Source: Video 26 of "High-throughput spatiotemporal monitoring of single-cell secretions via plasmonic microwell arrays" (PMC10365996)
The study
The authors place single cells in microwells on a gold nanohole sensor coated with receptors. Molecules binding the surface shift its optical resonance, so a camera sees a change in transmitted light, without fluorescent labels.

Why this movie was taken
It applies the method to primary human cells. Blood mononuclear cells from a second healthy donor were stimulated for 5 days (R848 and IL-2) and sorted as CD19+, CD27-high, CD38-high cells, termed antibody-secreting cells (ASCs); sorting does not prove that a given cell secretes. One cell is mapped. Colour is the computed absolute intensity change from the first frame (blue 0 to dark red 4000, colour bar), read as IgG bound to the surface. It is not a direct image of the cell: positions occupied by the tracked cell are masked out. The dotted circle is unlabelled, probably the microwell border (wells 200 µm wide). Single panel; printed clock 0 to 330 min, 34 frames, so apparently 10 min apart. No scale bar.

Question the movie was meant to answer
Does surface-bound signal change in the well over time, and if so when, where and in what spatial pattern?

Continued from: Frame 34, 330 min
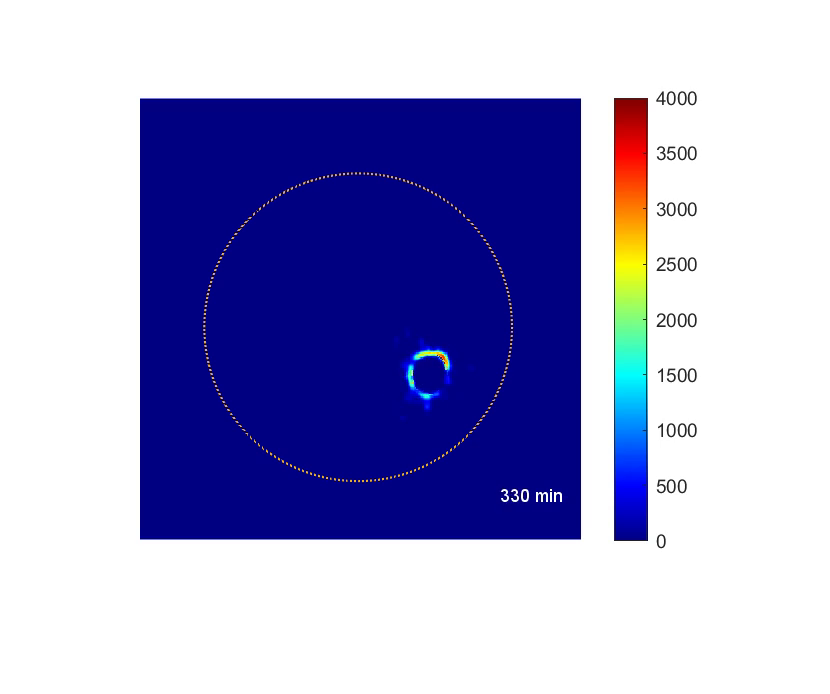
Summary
A B-lineage cell stimulated with R848 and IL-2 sits over receptor-coated gold, which should capture nearby IgG as the cell secretes it. Plasmablasts generally assemble IgG in an enlarged endoplasmic reticulum and release it continuously, so a secreting cell should load the closest receptors first.

This cell stayed nearly in place for 330 min. A faint arc appeared by 50 min, peaked near 1,200 units at 80 min, and covered roughly 60% of the rim by 100 min. From 130 to 180 min the wall-side flank rose from about 300 to 2,350 units. In the companion transmitted-light movie the cell's edge advanced on that same side, so the edge probably contributed. The ring then lost over a third of its total by 200 min, too quickly for tightly held IgG, and partly recovered at 210 min. It flickered with little net gain to 290 min, rose to 300 min, jumped around nearly the whole rim at 310 min, and held. By 330 min the shoulder was near 3,000, the mid-arc about 2,500, and the rim at the tail's base about 1,600, while the distant floor stayed near zero.

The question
Yes, the signal changes. It is faint at 50 min, clear by 80 min, and grows unevenly to 330 min, with a setback from 180 to 200 min. It forms a lopsided ring a few micrometres wide that hugs the cell's outline, strongest on the side opposite the tail and its wall-facing shoulder, and weakest toward the nearest wall. No clear front crosses the well. A non-secreting hybridoma cell in the same study gives only brief flickers up to about 600 units, with a summed signal about 40 times smaller than the final ring here, so the ring is not ordinary background.

The movie answers when, where and in what pattern clearly, but whether the signal is secreted IgG only partly. The map hides the direction of the change; in the transmitted-light movie the floor beside the arc and shoulder dims, as binding may do on one side of the resonance (PMC12021086), but so does floor reached by a cell edge. The control cell did not spread, so it does not test that.

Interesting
First, the ring fades within a few micrometres. Free diffusion from a small source should fall off more gently, so rapid capture, a display threshold or cell-edge contact may sharpen it. A later version of this method subtracts a reference well with a noise threshold and masks all ground the cell has ever covered, because cell movement confounds the signal (PMC12021086); I do not know that this map was made identically. I am confident of the pattern but not its cause. Unthresholded signed maps, brefeldin A-treated cells and receptor-free floors would separate these.

Second, the shoulder is the strongest stretch from 210 min, and there the cell bulged by about 2 µm by 180 min and developed a small bright body just inside its edge from about 190 min. This could be a vacuole, a bleb or a site of uneven contact. It makes the shoulder the least secure evidence of secretion and the gradual rise at the tail's base after 270 min the more secure. My confidence in polarised release is low. Imaging the Golgi and the cell's footprint alongside the map would test it.

Third, the tail repeatedly fades and returns at the same place, visible at 140, 210, 260 and 330 min, and no matching protrusion can be made out in the transmitted-light movie. It could be a thin protrusion, deposited membrane, or a surface defect. My confidence in any one is low. A membrane dye, then removing the cell and staining the floor for IgG, would distinguish them.

